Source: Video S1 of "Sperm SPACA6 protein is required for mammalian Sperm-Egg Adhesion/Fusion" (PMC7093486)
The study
The authors used CRISPR/Cas9 to delete most of the Spaca6 gene in two mouse backgrounds (C57BL/6J and FVB/N), and study what this immunoglobulin-like sperm protein does in fertilization, through matings, in vitro fertilization, sperm injection into eggs and immunostaining.

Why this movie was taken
It belongs to the in vivo part. A C57BL/6 Spaca6 knockout male was mated with a wild-type female; mating was checked by the vaginal plug, and the oocytes were recovered from the oviduct the next day and filmed live. The oocytes are wild type; any sperm come from the knockout male. Each oocyte is surrounded by a coat, the zona pellucida, and the gap between coat and oocyte is the perivitelline space. It is a single-panel, greyscale-looking transmitted-light view with no fluorescent marker; several oocytes are in the field. No clock or scale bar is visible in the frames supplied, and frame interval and magnification are not stated. Many frames in the file are repeats.

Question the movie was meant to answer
After natural mating, where are the knockout male's sperm relative to the oocytes and their coats, and what are they doing?

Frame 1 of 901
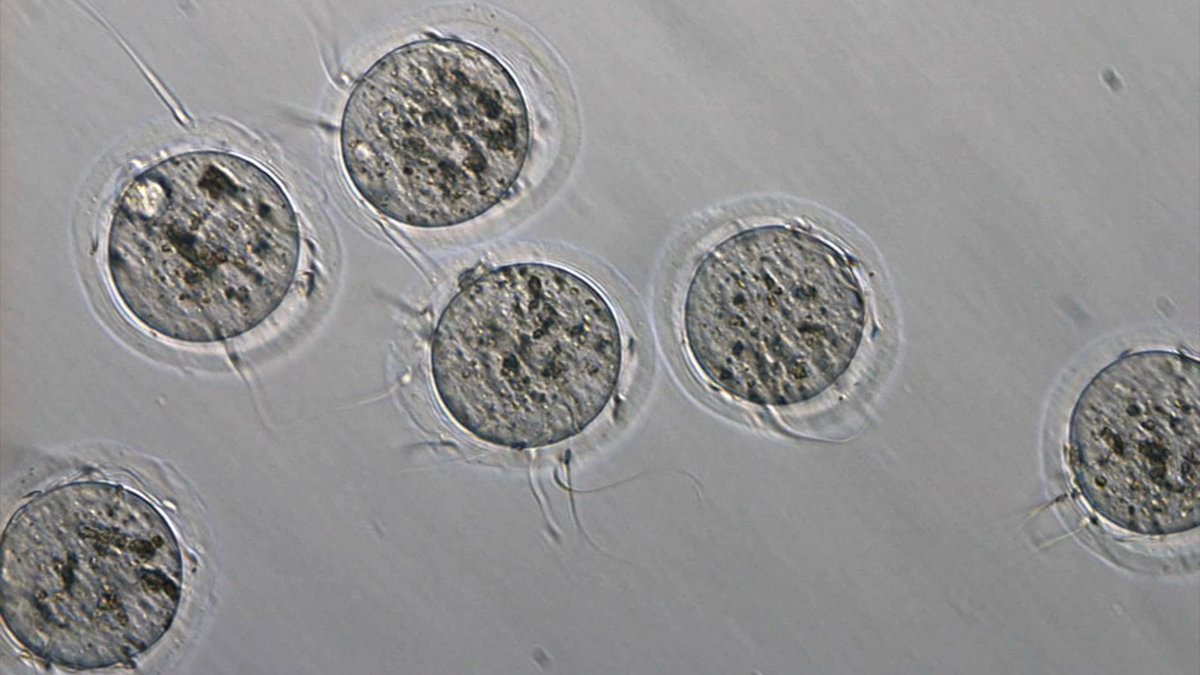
Fertilization is paused, or failing, at some step between sperm and egg, and this movie asks which one. Normally a mouse sperm that has been capacitated and has shed its acrosome penetrates the zona pellucida, crosses the perivitelline space, and binds and fuses with the oocyte membrane; in other work, binding depends on sperm IZUMO1 and oocyte JUNO. Fusion then activates the egg, which releases its cortical granules, hardens the zona and makes its membrane unreceptive, so few extra sperm get in. Here wild-type oocytes have met sperm lacking SPACA6 in the oviduct, so any fault should lie in the sperm.

The oocytes are still single, rounded cells inside intact zonae, without the cumulus cells that surround them at ovulation. Sperm have clearly reached them: tails project outward through or from several zonae, and slender dark bodies, probably sperm heads, lie in the perivitelline space, several around some oocytes. That argues against failed transport or zona penetration, and such accumulation would fit eggs that never raised their block. I cannot make out clear pronuclei in the granular cytoplasm, but this optical view cannot exclude them. A still frame also cannot show whether the sperm are moving, bound or fused.

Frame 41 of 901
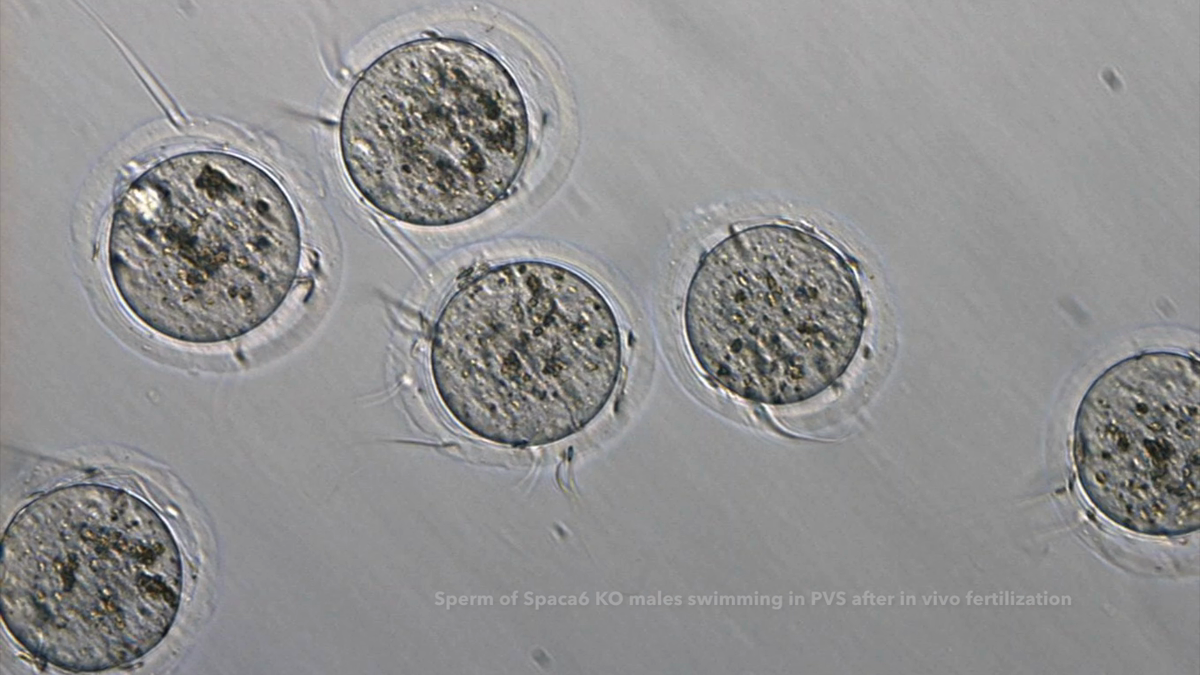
The knockout sperm are alive and beating, which the first still could not show. Outside the zona of the central oocyte, flagella that were fully extended swing, blur and change curvature from frame to frame, while their bases stay anchored in the coat. The long tail below the leftmost oocyte disappears and returns more than once. Inside that oocyte's perivitelline space, a sperm turns and bends into a clear hook beside the egg surface. Beside the oocyte to the right of the central one, a sperm shifts along the gap by roughly 13 degrees of the egg's circumference, so at least one is displaced and not merely tilting. The caption likewise describes sperm swimming in this space.

Beating means that the axonemal dyneins still have ATP and that the flagella work without SPACA6. In other work, a fertilizing mouse sperm stops beating first and its membrane fuses about a minute later (PMC4990900), so continued movement suggests these sperm have not fused. Many other heads change place little, so they could be loosely bound, wedged in the narrow gap or held by the zona. The oocytes remain single, rounded cells.

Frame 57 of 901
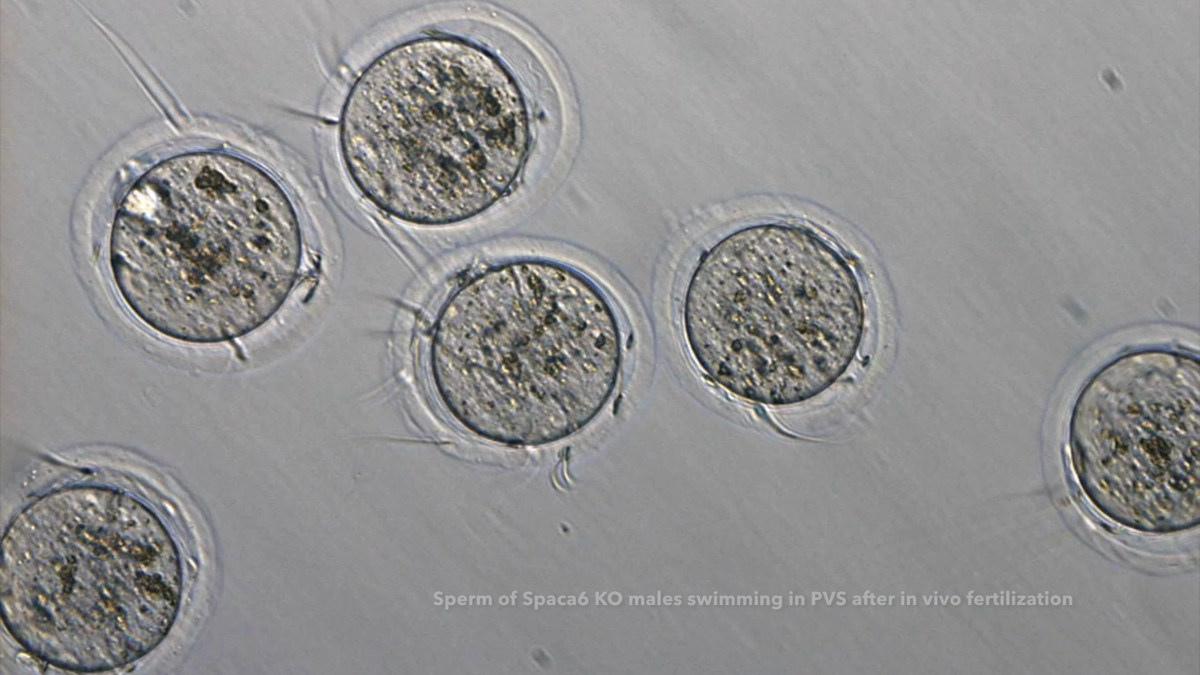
The knockout sperm keep spending energy on beating, but it brings them no visible progress into the egg. Beneath the central oocyte, a flagellum curls, sweeps out to nearly full length, then curls again while its base stays at the zona. Tails on its lateral side swing back and forth the same way, so these are repeated bending cycles of held sperm, probably driven by dynein sliding along the axoneme.

Within the perivitelline space, the sperm beside the oocyte to the right of the central one folds into a sharp hook, pales, and shows as a hook again slightly farther along the egg. It is therefore turning and creeping between egg and coat. The slender body beside the uppermost oocyte fades and returns, which fits a head tilting or moving through focus. Such mobility argues against fusion for these sperm.

Not all are active: the long tail above the leftmost oocyte stays straight and still. It could be exhausted, dead, trapped or, less likely given the knockout, fused; stillness alone cannot distinguish these.

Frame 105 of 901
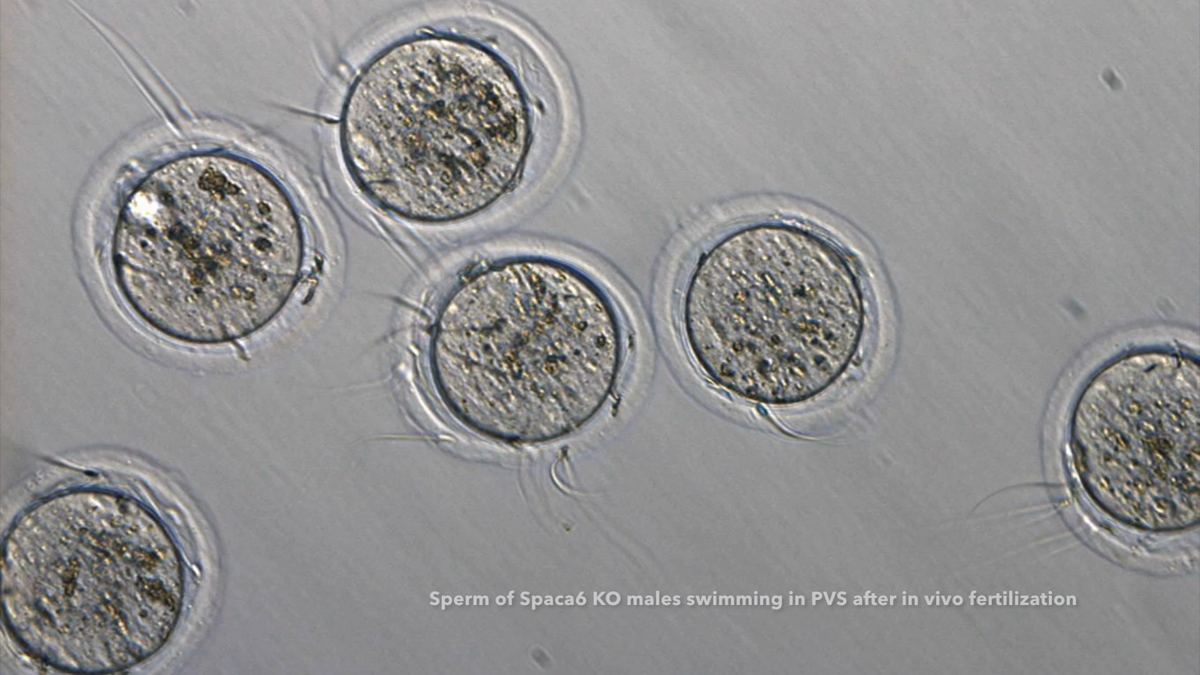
Sperm are held at more than one egg's coat and keep beating there. At the rightmost oocyte, several flagella fan out from one patch of zona and sweep from faint blurs to clear arcs. Beneath the central oocyte, curled and longer tails again lie side by side, as they did at the start, so more than one sperm is caught there.

In the leftmost oocyte's perivitelline space, the two dark bodies, probably heads, barely move, while a thin line beside the upper one changes its curve, probably its tail flexing between egg and coat. Another thin line running from them across the egg becomes clearer, probably a flagellum lying over its surface. That would fit a sperm inside the coat but not taken up, though a projection cannot prove its depth.

The granules of the uppermost oocyte look rearranged, but every egg's dark rim thickens in the same frames, so a change of focal plane explains this without any turning of the egg or cytoplasmic flow. No oocyte visibly divides or changes shape.

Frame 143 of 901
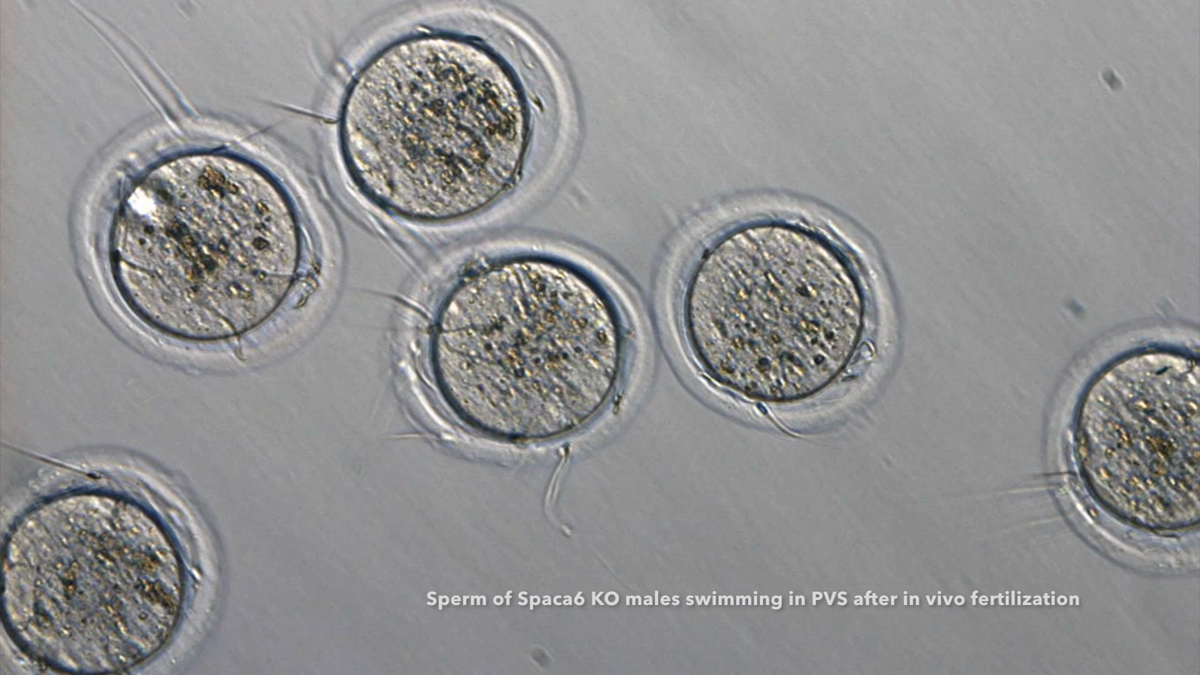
Knockout sperm are still moving inside the coats, so penetrating the zona has not led to a visible end point at the egg membrane. Beside the oocyte to the right of the central one, a looped sperm comes into view in the perivitelline space, close to where a bent one was folding earlier. It probably circles or flexes in and out of the focal plane, which would be hard for a sperm whose head had fused.

At the central oocyte, a thin flagellum-like line, faint before, now runs clearly from the zona across the egg's outline as the focal plane shifts, suggesting a sperm lying partly through the coat, above or below the egg. Beneath it, the curled tail loosens into a long curve through several changes of shape, still anchored at its base.

The paired heads beside the leftmost oocyte hold their place although their contrast softens, probably with focus. A thin arch from the upper one rises and falls against the egg, probably its tail. Lasting contact like this could mean adhesion without fusion, but confinement would look similar. No oocyte divides.

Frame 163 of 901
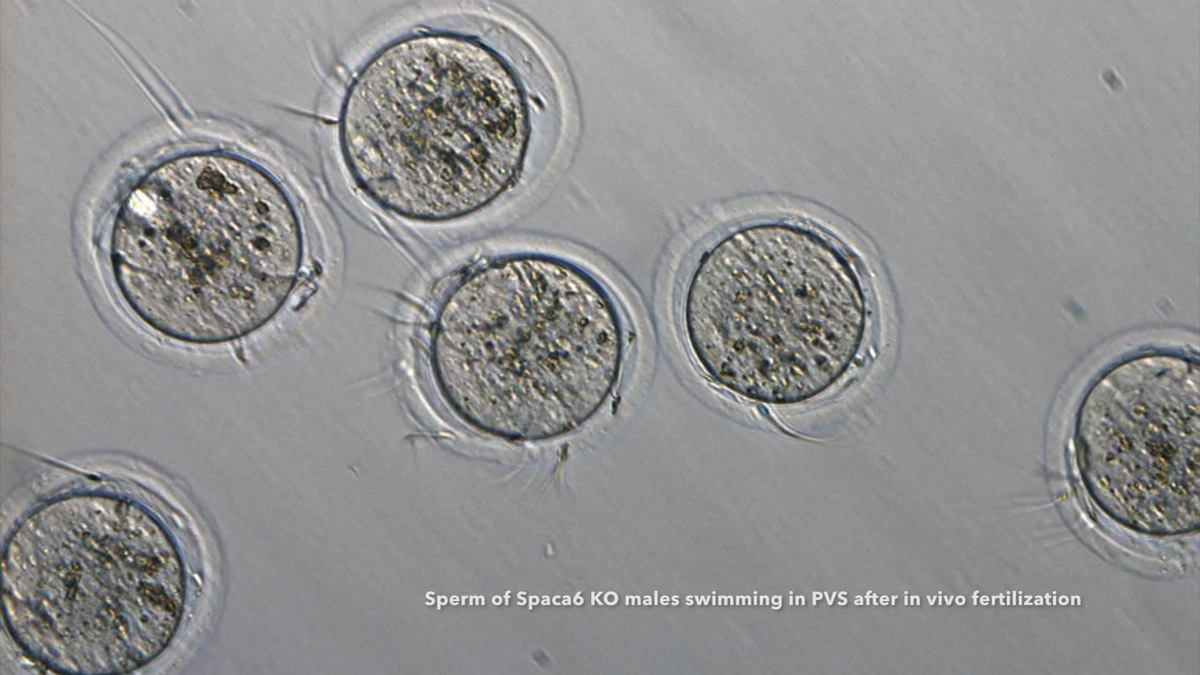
The knockout sperm go on beating in cycles while their attachment points stay put, so the motor works but its force is not turned into entry. Beneath the central oocyte, the long tail collapses into a short tuft, extends again, then shortens once more, all from the same place at the zona. On that oocyte's lateral side, two flagella separate, swing together and fan out again. By contrast, the curved tail under the oocyte to its right keeps the same arc and only becomes clearer, so the sperm carrying it is quiet, held in the coat and perhaps spent or dead.

Next to the leftmost oocyte, the paired heads darken and sharpen without changing position. Every egg's rim thins at the same time, so this is refocusing, which also makes focus the likelier reason for their earlier softening. Their fixed position still fits adhesion or trapping; fusion cannot be judged from it. The looped sperm right of centre becomes indistinct, which the same refocusing could explain. No oocyte divides.

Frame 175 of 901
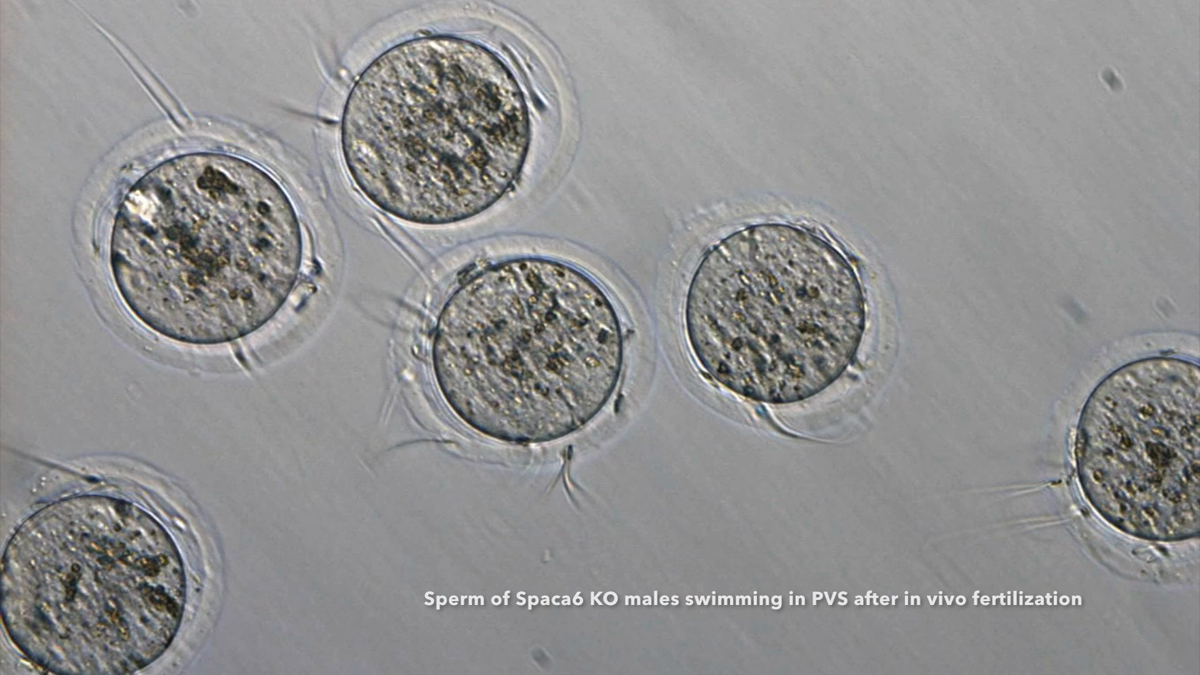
The knockout sperm keep working against fixed anchors, now most clearly beneath the central oocyte. Its tails lengthen into a sweeping curve, then draw back into a short fork of at least two strands, confirming that several sperm are held there. The rightmost oocyte's flagella spread into long, separate bundles.

In the uppermost oocyte's wide perivitelline space, a slender sperm that had shown mainly as a short dark body becomes a longer line lying close to the egg's curve. The focal plane jumps during the same frames, so the lengthening may be more of the sperm coming into view than a tail swinging; it cannot settle whether that head is free or fused.

By contrast, the paired heads beside the leftmost oocyte and the straight tail above it hold their positions, so adhesion, trapping and exhaustion all remain possible there. All the oocytes stay single, rounded cells, with no visible sign of sperm incorporation.

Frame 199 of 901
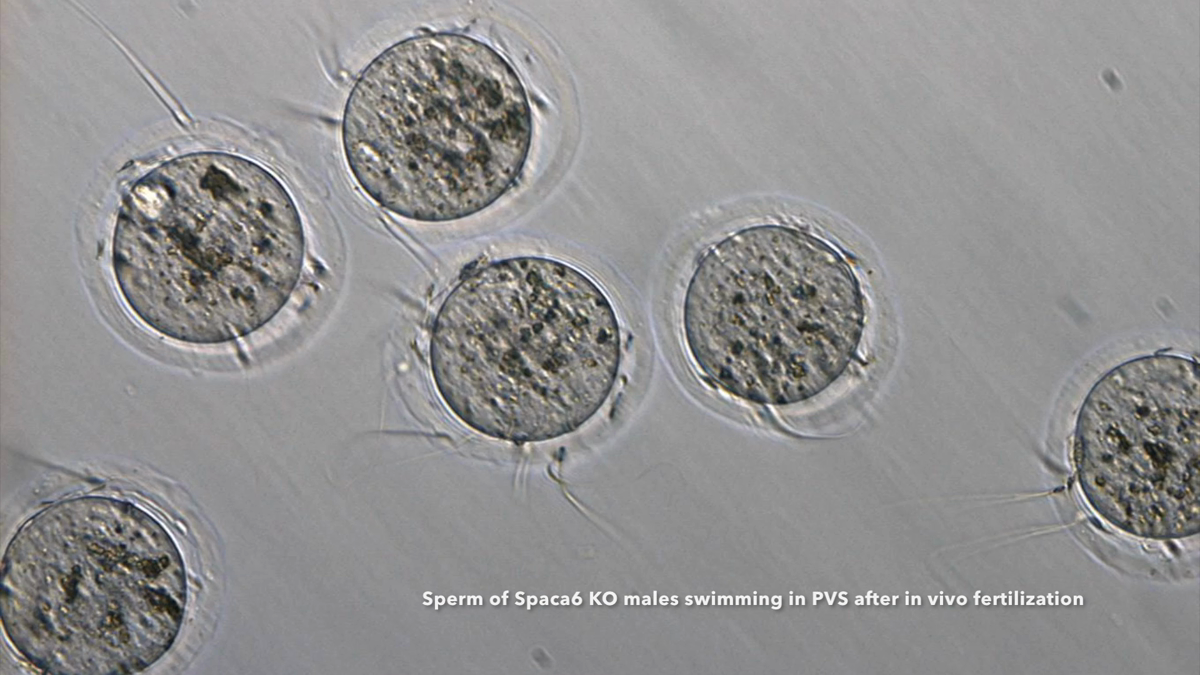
The knockout sperm keep beating against their attachments, and none visibly moves on into an egg. Beneath the central oocyte, the forked tails sweep into a long arc, draw in and extend again, ending with one flagellum sharply looped near its base, next to a dark body that is probably its head. A bend that tight in a held sperm could reflect the strong, asymmetric beating that calcium drives in hyperactivated sperm in other work, though beat shape alone cannot establish this.

A short dark body at the central oocyte's upper lateral margin, visible in the first frames, sharpens again and stays there through several changes of flagellar shape. It is probably another sperm head, one that was already inside the coat. Farther down the same side, small strands between egg and coat change shape from frame to frame, so sperm are active there too.

The paired bodies beside the leftmost oocyte remain in place. Granule patterns in several eggs change as the focal plane shifts, so they say nothing about movement of the eggs. No oocyte divides.

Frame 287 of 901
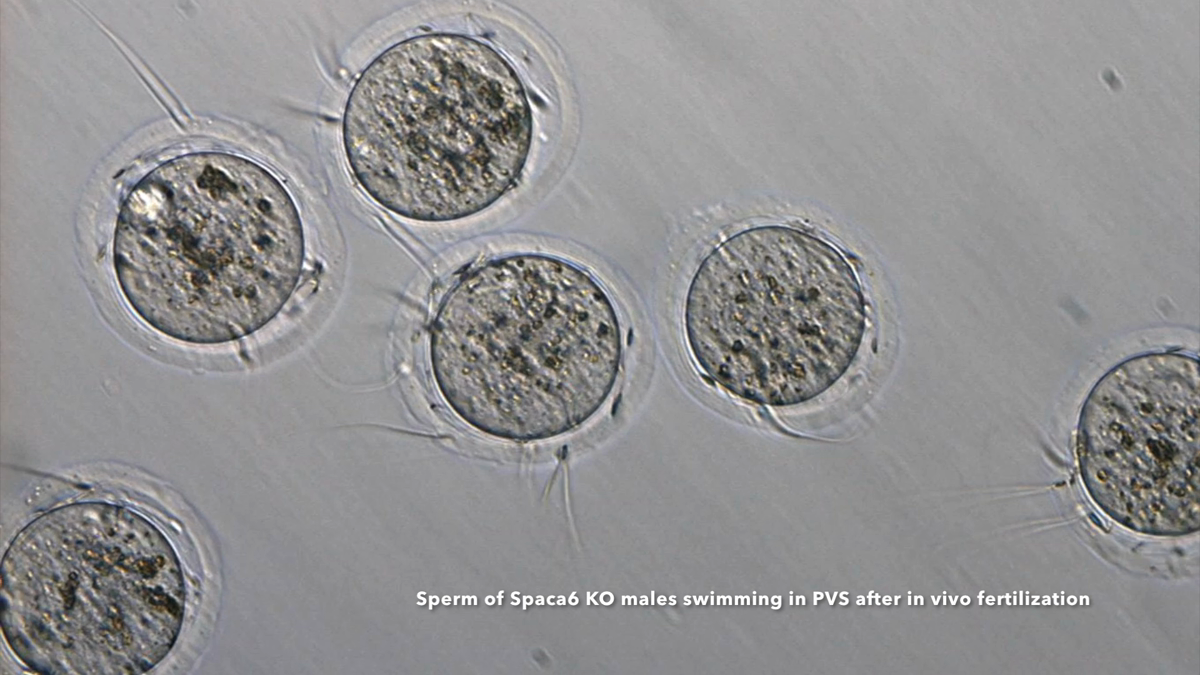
Knockout sperm inside the central oocyte's coat are still flexing, and this is among the clearest signs yet of movement in the perivitelline space itself. Along the egg's upper lateral side, slender strands shift between short segments, a curved line following the egg surface, and straighter lines. Meanwhile the dark body noted there earlier keeps its place, which strengthens its reading as a sperm head. The strands are probably a tail, or several, beating in the narrow gap while a head is held by adhesion or wedging. If they belong to that head, their movement argues against completed fusion. Beside the oocyte to the right, a sperm also turns between egg and coat, from a hook to a slender body lying along the gap.

Outside the central zona, a flagellum that first shows as faint streaks swings into a long, hooked arc reaching toward the leftmost oocyte. The tails below it sweep, then extend as separate strands. Their bases stay put, so bending still yields no visible advance.

At the leftmost oocyte, the upper of the paired heads stays fixed, while a blurred dark body below them begins to edge away around the egg. It is probably another sperm, out of focus. The long outer tail stays straight. The eggs turn by only about two degrees inside their coats, and none divides.

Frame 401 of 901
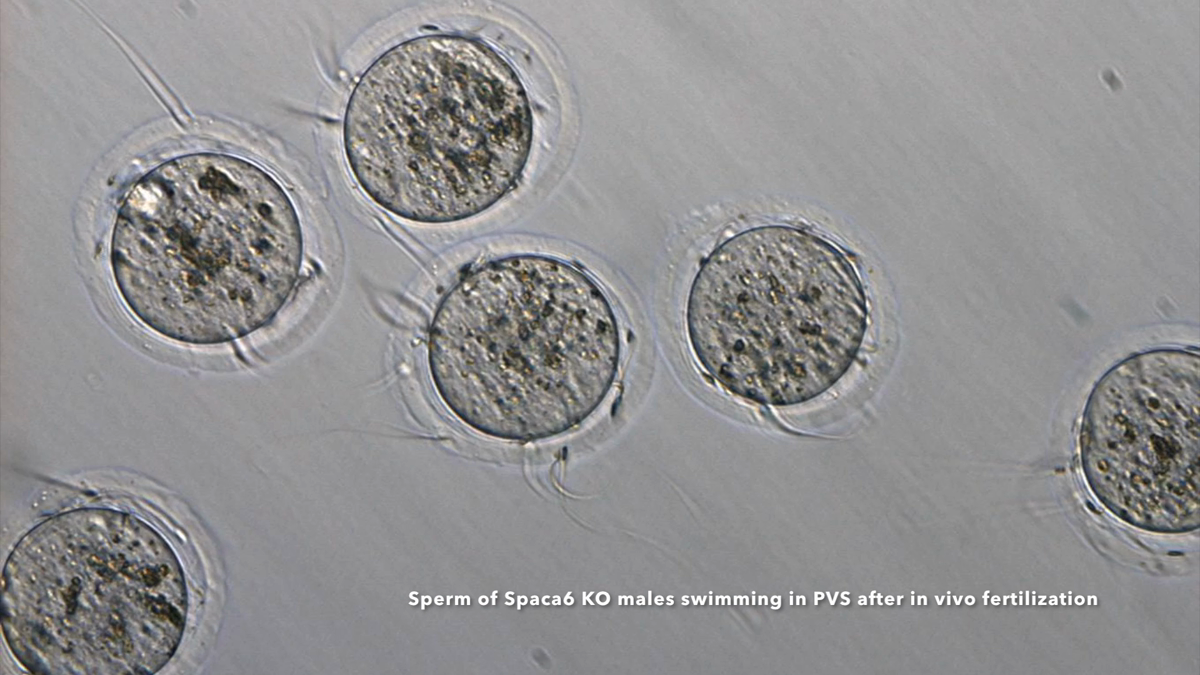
The knockout sperm are still beating, and some inside the coats now clearly change place. In the leftmost oocyte's perivitelline space, the lower of the paired heads fades until one dark body remains, with a narrow line lying along the egg. Meanwhile the blurred body that had parted from them moves steadily on around the egg, probably a sperm sliding in the gap. The remaining head keeps its place, but a thin arch rises and flattens beside it, as a flexing tail would. That fits adhesion or wedging better than fusion.

Beside the oocyte to the right of the central one, a sperm folds into a hook, straightens into a slender dark body and folds again, so it is free to turn. At the central oocyte, strands and a small dark body between egg and coat come and go beside the steadier head. On its opposite side two dark heads stay fixed while a bent tail arches between them and the egg.

Outside, the rightmost oocyte's flagella pass from a spread fan to a curved arc, straighten, then fade from focus. The tails beneath the central oocyte shorten, extend and end curled. These cycles show continuing flagellar power without visible entry. The straight outer tail remains still, and no oocyte divides.

